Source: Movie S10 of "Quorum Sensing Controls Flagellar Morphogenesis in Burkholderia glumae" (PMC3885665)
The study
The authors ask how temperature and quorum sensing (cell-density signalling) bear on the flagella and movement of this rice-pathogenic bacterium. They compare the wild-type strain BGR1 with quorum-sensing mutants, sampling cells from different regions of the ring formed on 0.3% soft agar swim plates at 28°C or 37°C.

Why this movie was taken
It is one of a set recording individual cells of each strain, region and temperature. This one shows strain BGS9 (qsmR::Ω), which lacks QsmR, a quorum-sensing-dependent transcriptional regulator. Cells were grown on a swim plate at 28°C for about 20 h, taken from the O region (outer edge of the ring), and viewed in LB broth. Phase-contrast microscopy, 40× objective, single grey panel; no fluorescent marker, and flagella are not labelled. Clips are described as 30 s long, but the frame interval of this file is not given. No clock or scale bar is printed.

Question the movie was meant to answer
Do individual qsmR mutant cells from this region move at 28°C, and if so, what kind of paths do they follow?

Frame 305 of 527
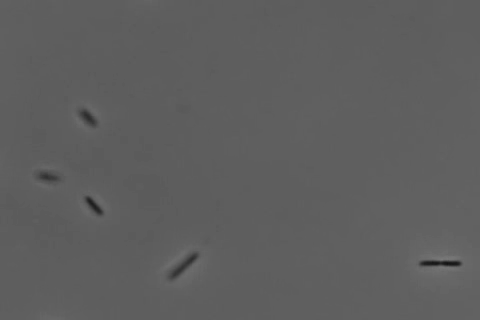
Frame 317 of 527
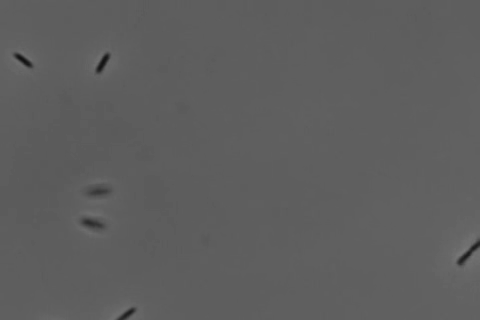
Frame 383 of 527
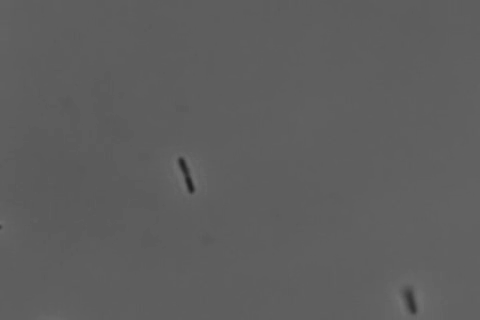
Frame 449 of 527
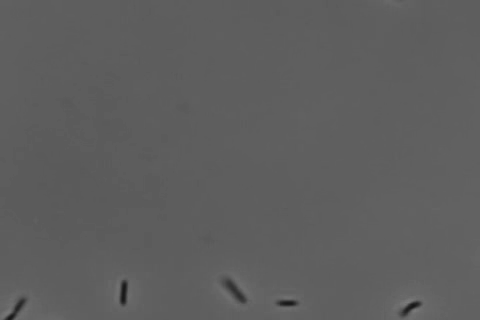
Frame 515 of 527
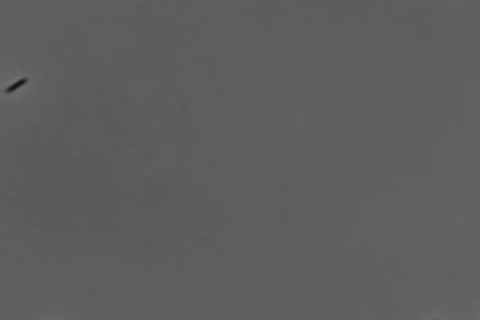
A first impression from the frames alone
Dividing cell stalls for about 15 frames, flexes, then leaves with its former rear end leading: possible tug-of-war between motors at the two poles. Seen: the constricted cell swings to near horizontal by frame 391, is in almost the same place at 406 with its halves at an angle or unequally focused, then covers several of its own lengths by 449. The notes' frame-to-frame tracking says the leading end changed. Known: B. glumae has polar flagella, and polar-flagellated cells can reverse by switching motor direction. Inference: a simple switch need not involve a long stall with bending. If both poles of a predivisional cell carry working flagella, opposed drive would stall it and flex the septal hinge until one pole wins. The notes suggest flagella at both poles but not opposed thrust as the cause of the stall.

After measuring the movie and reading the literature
Dividing bacterium pauses, then swims off backwards
One dividing bacterium swims in, turns on the spot for about 20 frames, then leaves with its former tail end in front; long pauses also occur in shorter cells and in the normal strain, so an ordinary pause-and-reverse is the likelier reading, but the cause was not tested and a pull from flagella at both ends remains possible.

The cause of this event is untested: flagella are unlabelled. What can be shown is one event in one cell.

The event is real. A long rod with a clear mid-cell constriction, presumably about to divide, enters from the top at 5.7 px/frame, stops for about 20 frames near the lower left centre, and leaves at almost the same speed. No axis step exceeds 39 degrees, so its ends can be followed, and the end that trailed on the way in leads on the way out. It stays nearly full length throughout, so it is not standing on end, and it turns about its middle, so it is not held by a pole.

The flexing needs a different reading. The halves appear bent as much before the stall as during it (15 and 12 degrees rms). In the runs the bend changes side in 45 of 74 frame steps; in the stall, in 5 of 18. The simplest account is a bent body rolling about its axis, with the roll slowed. The bend is therefore not evidence that opposed thrust folds the septum. Turning during the stall exceeds a rough Brownian estimate, which suggests some motor activity but rests on assumed scale and frame rate.

Is stalling special to dividing cells? Slow spells of ten or more frames occur in 7 of 20 shorter swimmers here, 13 of 38 in wild-type S1 and 7 of 23 in S4, but 0 of 49 in S2. Eight such events, target excluded, are flanked by runs; four end in a path change over 120 degrees, three of them in two S1 tracks. One unconstricted wild-type cell, checked by eye, stalls three times. Against this, no flanked S4 stall is a reversal, near-180-degree reversals usually take 1-3 frames, and exchange of ends was tracked only in the target. Long swimmers stalled in 2 of 3 here and 0 of 2 in S1: too few.

I favour an ordinary pause and reversal (about 55%). Opposed flagella at two poles (about 28%) would also give a stall, slow roll and swap of leading end. The authors' micrographs include a qsmR mutant with filaments at both ends, but from the inner region; they state that all outer-region mutants had normal polar flagella. The passages and figures examined do not describe stalls or dividing swimmers.

Both mechanisms are known elsewhere: body-halting motor stops in Pseudomonas putida, pauses after soft agar in P. aeruginosa, and slowing by opposed bundles in Helicobacter suis. I found no report for a predivisional cell of a normally one-ended species in six searches (38 include them). Labelled flagella on constricted cells would decide it.

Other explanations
1. Opposed flagella at both poles of a predivisional cell (about 28%). For: constriction; exchange of leading end; slowed roll with continued turning; a second long bent cell (43 px, track 20) is slow in about frames 233-268; one published BGS9 I-region micrograph has filaments at both ends. Against: flagella unseen; the paper says all O-region mutants had normal polar flagella; in this movie long swimmers are not slower overall (slow fraction 0.26 long, 0.31 shorter), and 1 of 3 long swimmers never slowed; a stopping unipolar bundle also slows roll.
2. Non-polar or disordered flagella from the qsmR defect (about 8%): reported for the I region, not O; stalls in wild type show it is not needed.
3. Transient sticking (about 6%): no pole is fixed; mid-body or near-glass contact is not excluded.
4. Vertical excursion (about 3%): full apparent length and continued focus of at least one half argue against it.
5. Septal hinge folded by opposed thrust: not supported as a separate claim, since the bend is as large before the stall; hinge flexing and roll cannot be fully separated in two dimensions.

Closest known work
Nearest: PMC5711944 (opened in passages): Pseudomonas putida with one polar tuft; pushing, pulling and wrapped modes, with motor stops, some long enough to halt the body. Same: a halt in a polar-tuft swimmer. Differs: labelled flagella; retrieved passages do not treat dividing cells. What is left as new: one halt with exchange of leading end in a constricted B. glumae qsmR cell.
PMC6158295 (opened in passages): Helicobacter suis with bundles at both poles; slower when both are extended, read as opposed thrust, sometimes without body rotation. Same: the mechanism proposed. Differs: permanently bipolar species.
PMC7332011 (opened in passages): Campylobacter jejuni, opposed flagella; run-reverse-run, and run-pause-run in straight mutants. Differs: bipolar species, wrapping.
PMC13188907 (opened in passages): Pseudomonas aeruginosa; pauses with reorientation persist in liquid LB after soft agar. Same: pausing in broth after soft agar. Differs: single flagellum, c-di-GMP mechanism.
Abstracts only, not opened: PMC9021275 (modelling of polar tufts, pauses), PMC7326100 (E. coli reversal without motor switching), PMC13556257 (bipolar flagella in fleN mutants).

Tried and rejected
Duplicate frames: none. Fixed-pole tether: ends scatter more than the middle. Whether dividing cells stall more: not answerable. By length, 2 of 3 long swimmers stalled here, 0 of 2 in S1, 0 of 1 in S2, none present in S4; length is not constriction. Two long cells fell below the swimmer criterion: track 22 here (constricted; about-turn near frame 302, then slow at the frame edge) and S1 track 49 (wild type, slow and turning for 109 frames, with an encounter). Tracks can break or swap at crossings (S1 track 26 is such an encounter), so counts are approximate and only some events were checked by eye. Literature: open PMC only, 6 searches.

